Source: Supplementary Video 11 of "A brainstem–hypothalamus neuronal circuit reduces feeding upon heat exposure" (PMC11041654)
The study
The authors ask how heat exposure affects feeding in mice, and whether tanycytes, cells lining the third ventricle of the hypothalamus with a long basal process reaching into the tissue, receive and respond to neuronal input.

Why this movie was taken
It is one of a series of calcium recordings in acute coronal hypothalamic slices (250-300 µm) from adult Rax-CreERT2::PC-G5-tdT mice, in which tamoxifen makes tanycytes express the calcium sensor GCaMP5g (brighter when calcium rises) and tdTomato. Here the slice is superfused with 50 mM KCl, used to depolarise cells indiscriminately; a separate movie shows the period before KCl. Single-plane confocal images of GCaMP5g only, 20x objective, 512 x 512 pixels, 488 nm excitation, 600 ms between frames; the movie is said to play at 50 fps. One panel in false colour, apparently dark blue for low and red to yellow for high signal. No clock, scale bar or labels are visible in the two frames checked. When KCl reaches the slice is not marked. The last frame has a black band at the bottom, possibly from image alignment.

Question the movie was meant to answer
Does the GCaMP5g signal in tanycytes change during KCl superfusion, and if so where and when?

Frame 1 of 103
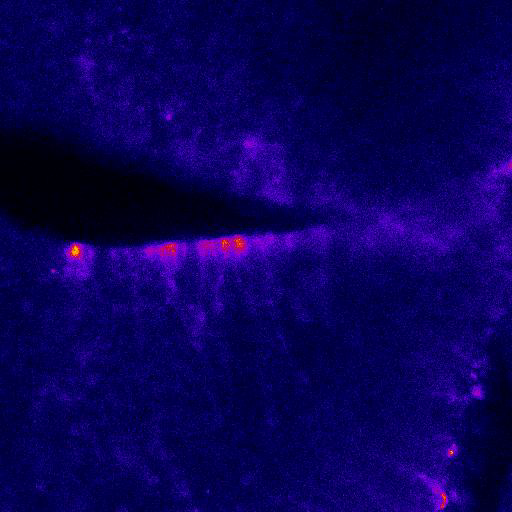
Tanycytes line this third ventricle, the empty tapering cleft, with their cell bodies facing the cerebrospinal fluid and a single long basal process reaching into the hypothalamus. From other work, swellings and boutons on these processes contact neurons and blood vessels (PMC7818493), and tanycytes raise calcium in response to ATP, histamine and acetylcholine (PMC3605593). GCaMP5g reports that calcium here.

The experiment asks whether tanycyte calcium changes when 50 mM KCl collapses the potassium gradient. That should depolarise neurons, open their voltage-gated calcium channels and release transmitter. Tanycyte membranes are mostly potassium-selective, so KCl depolarises them too, although a 2013 review knew of no voltage-gated channels in them (PMC3605593). A response alone would therefore not prove neuronal input.

The slice may already be responding. In the separate pre-KCl movie of this same field, the same wall cells were already bright, so much of their signal is resting calcium or strong expression. Now the soma farthest from the cleft tip and the pair nearer the tip are about 1.3 to 1.4 times brighter than they were there, and diffuse signal near the outer tissue edge is about twice as strong, while much of the wall is unchanged. Different imaging settings would be expected to scale the whole field more evenly, but a slightly different focal plane remains possible. The opposite wall shows diffuse signal with a few spots, probably because of patchy recombination or a tilted cut.

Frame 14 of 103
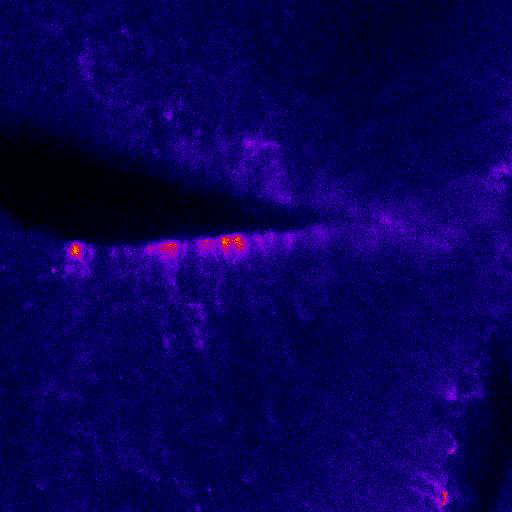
Single tanycytes are already signalling, without recruiting the wall as a whole. Over these 13 frames, about 8 s if every acquired image is shown, the soma farthest from the cleft tip pulses about 25% above its level near 7 s, and each member of the bright pair flashes by about a third for a single frame. In the separate pre-KCl movie the same somata varied by only about 4% from frame to frame. KCl may therefore already be acting here, although its arrival is unmarked and the rest of the wall stays at its own level.

Other changes are confined to processes or endings. Two short stretches of basal process below the bright cell bodies become more distinct late in the interval, and at the outer tissue edge one spot fades while signal just inside it strengthens; another spot there nearly doubles for a frame. The tissue barely moves over these seconds, so brief local calcium rises fit better than a shift through the focal plane. The steady part of the soma signal still fits either raised resting calcium or strong GCaMP5g expression.

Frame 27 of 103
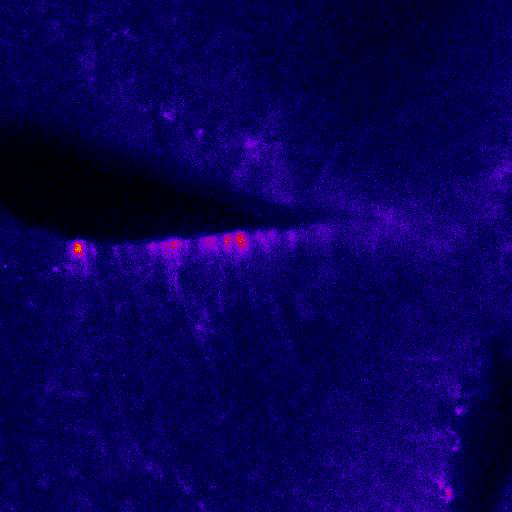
Several tanycytes fire calcium transients of their own about 16 s into the movie, if every acquired image is shown, while their neighbours stay out. The soma farthest from the cleft tip is the most active: it pulses about 2 s into the interval, sinks, then climbs over about 2 s to roughly one and a half times its trough about 7 s in and falls back within one frame. Such repeated rise and quick recovery suggests release and clearance of calcium rather than steady entry through the membrane.

A tanycyte in the middle of the wall has one clear transient. Its basal process, patchy at first, becomes traceable from the cell body into the parenchyma within about a second. The soma then brightens by about 45%, peaks a second later and recovers within 2 s. That order would fit calcium rising in the process before the soma, perhaps through local store release. Tissue drift is much too slow to switch a soma on and off this fast.

One small round spot across the ventricle doubles for a frame or two, and spots at the outer tissue edge rise up to nearly threefold for about a frame. If the edge spots are process endings, they are probably signalling locally, but their identity remains uncertain.

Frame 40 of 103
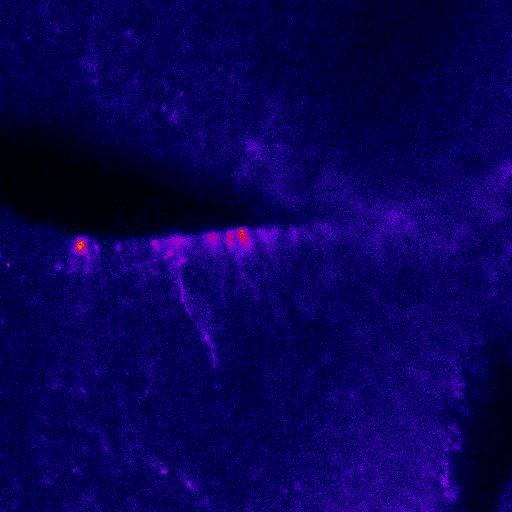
Calcium rises in the deep part of one long basal process and then appears closer to the ventricle, about 23 s in if every acquired image is shown. The process was broad and hazy for most of the interval. Its deep stretch lights first. One frame later, about 0.6 s, the fiber is a thin, continuous line reaching to just under the wall, with small bright patches near its origin, while the deepest part begins to fade. The cell bodies above do not brighten. This order fits input reaching the process deep in the tissue and calcium spreading toward the soma. The wall creeps toward the cleft and the cleft tip narrows, but slowly and without the wall losing sharpness, so a change of focus is an unlikely cause of so abrupt an event. KCl is known to swell glia (PMC9352931) and could cause the creep, but drift would too.

The soma farthest from the cleft tip keeps pulsing, with peaks about 3 s and 6.5 s into the interval and a steep fall after the second. Across the ventricle, a small round spot nearly triples and is gone within about a second, at the same place where one flared earlier. That makes a cell more likely than a passing particle. Spots at the outer edge about double midway.

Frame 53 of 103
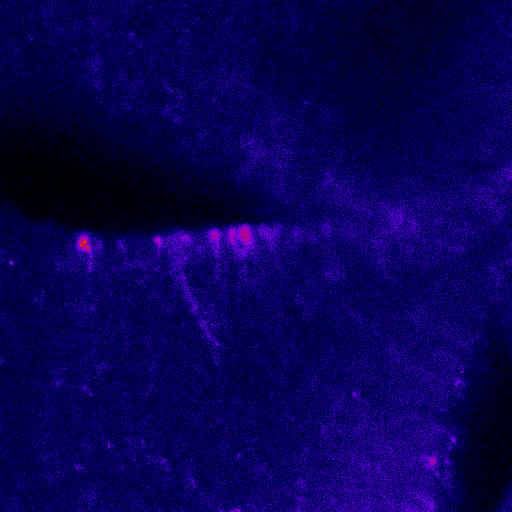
The long basal process completes its calcium wave at the start of this interval. Within one frame it is brightest along its inner half, about twice its earlier level, with a compact spot where it meets the layer of cell bodies. It has faded about a second later, so the bright region reached the wall roughly 1.2 s after the deep end first lit. No soma above it brightens, so the signal either stops short of the cell body or belongs to a cell whose soma lies out of plane. By 31 s, if every acquired image is shown, there is still no shared rise along the wall.

The soma farthest from the cleft tip pulses about 1 s and 5 s into the interval, then falls by nearly half in one frame and stays low. Beside the long fiber, one small cell body brightens alone by about 60%, also peaking about 5 s in and fading over the next 2 s. Just before its peak, a faint bent process seems to run from this soma toward the long fiber, but the link is unclear.

The round cell across the ventricle flares threefold as the fiber peaks, again in the same place. The bright pair dims gradually while the wall edge blurs, so loss of focus probably contributes there. Spots by the outer edge about double late.

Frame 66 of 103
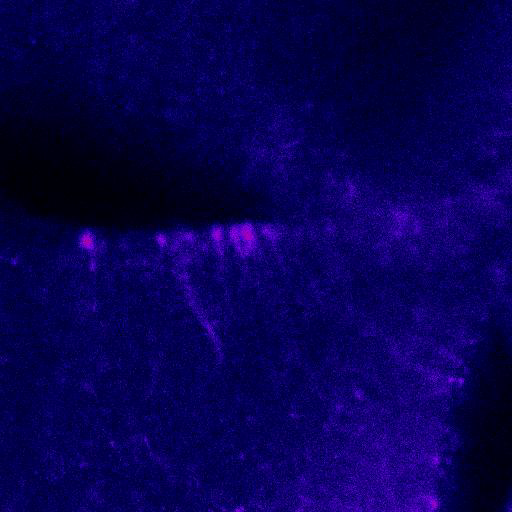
The tanycytes remain uncoordinated about 39 s in, if every acquired image is shown. Calcium falls in the most active cell rather than rising across the wall. The soma farthest from the cleft tip peaks about 1 s into the interval, drops by about a third within the next 2 s, then flickers once at a lower level. This cell is probably clearing calcium into stores or out across the membrane, but the wall is now visibly blurrier and the nearby somata dim slowly, so focus loss shares in the decline.

Basal processes again act without their somata. About 2 s in, a short curved stretch touching the long fiber nearly doubles and is gone within about a second. Just after it, a process beside the bright pair appears together with a small spot next to it, and both fade as quickly. The long fiber then shows a broad patch midway about 5 s in. About a second later the stretches on both sides of that patch brighten, toward the ventricle and more strongly away from it, and then fade. Calcium starting midway and spreading both ways would do this, unlike the earlier wave that began deep. Sustained, widespread KCl-driven entry is not evident.

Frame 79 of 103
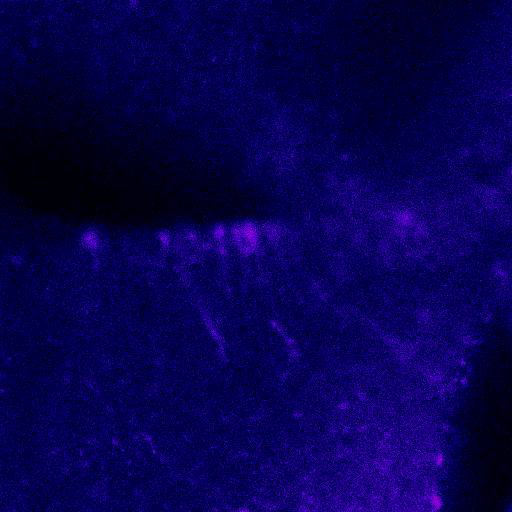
The tanycytes still show no wall-wide calcium rise about 47 s in, if every acquired image is shown, but activity has moved to the cells near the cleft tip. The bright pair brightens by more than half on its deep side about 1 s into the interval and by about 70% on its ventricular side about 4 s in. It falls within about a second, and ends weaker than it began. Different spots in one cell, or overlapping neighbours, could be releasing calcium in turn. The farthest soma keeps declining without another transient, and its blurring suggests focus loss is part of that.

Below the pair, a compact spot appears about a second after the second peak. One frame later it is brighter and sits on a thin process running in from the wall, while a second spot lights deeper and slightly to one side. In the next frame only the second spot remains. Because both are lit together and each stays in place, they are two separate sites rather than one drifting particle. About a second later a stretch of process brightens farther into the parenchyma, roughly in line with the first spot's process. Calcium could be travelling from the soma outward along that process, opposite to the wave in the long fiber, with the second spot belonging to a neighbour.

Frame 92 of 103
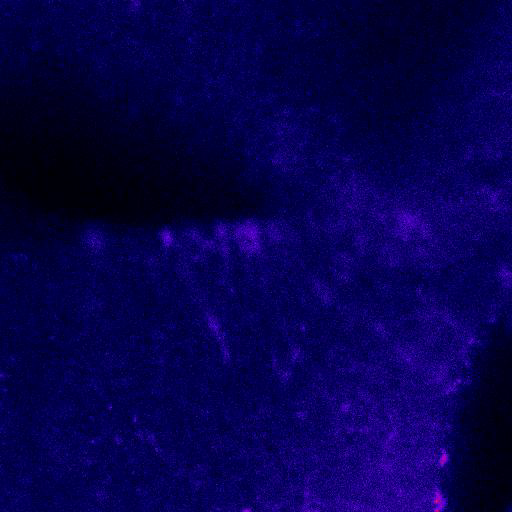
The tanycytes still show only local activity about 55 s in, if every acquired image is shown. The clearest event is in the basal process of the narrow cell beside the brightest soma. A small spot on this process doubles about 1 s into the interval, fades, then returns at nearly the same place about 2 s later, now about four times its resting level and joined to a thin line traceable from the soma and beyond the spot. Within 2 s it is almost gone, while the soma changes little. A fixed, recurring spot is probably a swelling or contact site releasing calcium locally; from other work, tanycyte processes carry swellings and boutons that contact neurons and vessels (PMC7818493). A dip of the process through focus is less likely, because it switches on within one frame while structures beside it hold steady.

The long fiber brightens at its distal end in the same frame as the spot's first flash, stays bright for about a second, then turns hazy. A second process, deeper below the cleft tip, flares briefly at its far end late in the interval. The soma farthest from the cleft tip dims and blurs, so focus loss may add to its calcium decline. Spots at the outer edge strengthen slightly, without wall-wide recruitment.

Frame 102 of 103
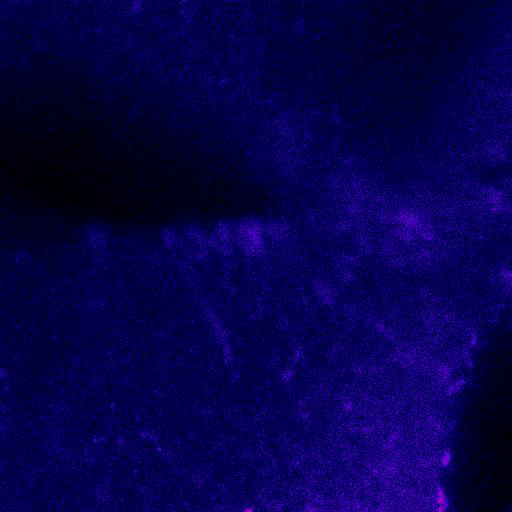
The tanycytes reach the end of the recording, about 61 s in if every acquired image is shown, with activity still confined to single cells and stretches of process. The small soma beside the long fiber starts bright but drops within about a second. Over the same second, a swelling midway along that fiber flares, then fades about as quickly. Soma and process could be signaling separately, or calcium could be moving outward.

A second process, deeper below the cleft tip, brightens at its far end. About 2 s later a spot nearer the ventricle appears, and within a second a thin line joins it to the far end before fading. The far end led here, so simple spread from the soma does not fit well; separate sites firing in turn would. The spot on the narrow cell's process returns faintly in place, in keeping with a fixed site.

Flares are sparser now than earlier, but the wall is also much blurrier, so waning calcium activity and poorer focus cannot be separated. The brightest soma dims only slightly. Across the recording, KCl superfusion goes with many more brief, local flares than this field showed in the separate pre-KCl movie, not with a sustained, wall-wide rise. With neurons unlabelled and KCl arrival unmarked, the frames cannot show whether neurons or the tanycytes' own depolarization drives them.

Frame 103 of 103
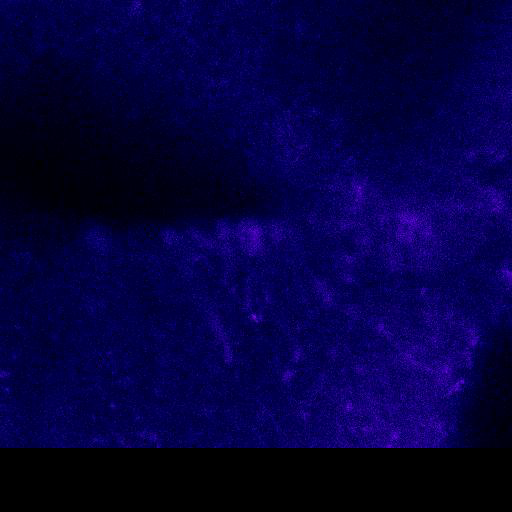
The tanycytes show no shared calcium rise in this last step of about 0.6 s, if every acquired image is shown. The brightest soma and its neighbours along the wall hold nearly steady, and the long fiber's middle stretch persists.

A compact spot does appear in the parenchyma below the brightest soma, with a faint, thin line running from it back toward the wall. Calcium may be rising locally in a swelling of that cell's basal process without involving the soma, as at other sites earlier. Another small patch brightens just beyond the cleft tip, and faint structures appear farther from the ventricle. With one frame and nothing after it, a brief release cannot be told from a focus change.

The lowest outer-edge spots fall in a strip without image data, from alignment or an unfinished scan, so their loss says nothing about calcium. The recording ends with scattered, local activity and no visible wall-wide response to KCl.

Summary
Tanycytes line the third ventricle and send a basal process into the hypothalamus, where, from other work, swellings and boutons contact neurons and vessels (PMC7818493). KCl at 50 mM should depolarise neurons and release transmitter, but it also depolarises tanycytes directly. GCaMP5g reports the resulting calcium.

The same somata along one wall were already bright, but steady, in the separate pre-KCl movie of this field. Here they and their processes flicker from the first seconds. The soma farthest from the cleft tip pulses about every 4 s until about 33 s (frame 55), assuming every acquired image is shown. At 23 to 24 s (frames 39 to 41) a calcium wave runs up one long basal process from its deep end to the wall. Flares lasting about a second continue in processes, often without their somata, and a round cell across the ventricle flares repeatedly in place. Diffuse signal near the outer tissue edge starts about twice its pre-KCl level and climbs by about a third by 47 s. Meanwhile the tissue creeps into the cleft and the wall blurs from about frame 30 to 45 onward, so movement probably causes much of the somata's dimming. No synchronous rise along the wall appears.

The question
Yes, for local signals. Counted the same way in both movies, strong brief flares occur about 87 times per minute here against 6 before KCl, and along the imaged wall and its processes 47 times against none. They are most frequent from about 8 to 31 s (frames 14 to 52). Drift of this size within the plane does not create such flares. Comparing levels assumes similar imaging settings, and KCl's arrival is unmarked, so a response may have begun before frame 1. Steady dimming of the somata far exceeds that in the pre-KCl movie but is mixed with defocus. The movie cannot say whether transmitter or direct depolarisation drives the flares. A 2013 review knew of no voltage-gated channels in tanycytes (PMC3605593), which leans toward an indirect route, but without labelled or blocked neurons neuronal input is untested here.

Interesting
Calcium starts at different places: at the deep end of the long fiber (frames 39 to 41), midway along it (frames 62 to 65), and at a fixed spot on the narrow cell's process (frames 80 and 84). These could be contact sites where input triggers local release. Confidence is moderate. Fast volumetric imaging with tdTomato as a focus reference, then blocking neuronal firing or depleting stores, would test it.

The soma farthest from the cleft tip pulses at intervals of 2 to 5 s (peaks at frames 12, 18, 26, 32, 38, 42, 49 and 55), with no such peaks before KCl. It could be cycling calcium through stores or following bursts of transmitter. Confidence is moderate that it repeats, low for the cause. Recording a nearby neuron at the same time, or repeating with tetrodotoxin, would separate these.

The ventricular wall moves and the cleft tip closes or leaves focus, whereas it hardly moved before KCl. High potassium swells astrocytes in other slices (PMC9352931), so swelling could contribute, as could the solution change. Movement is clear, but its cause is not. Compare tdTomato volumes during KCl and an osmolarity-matched control solution.

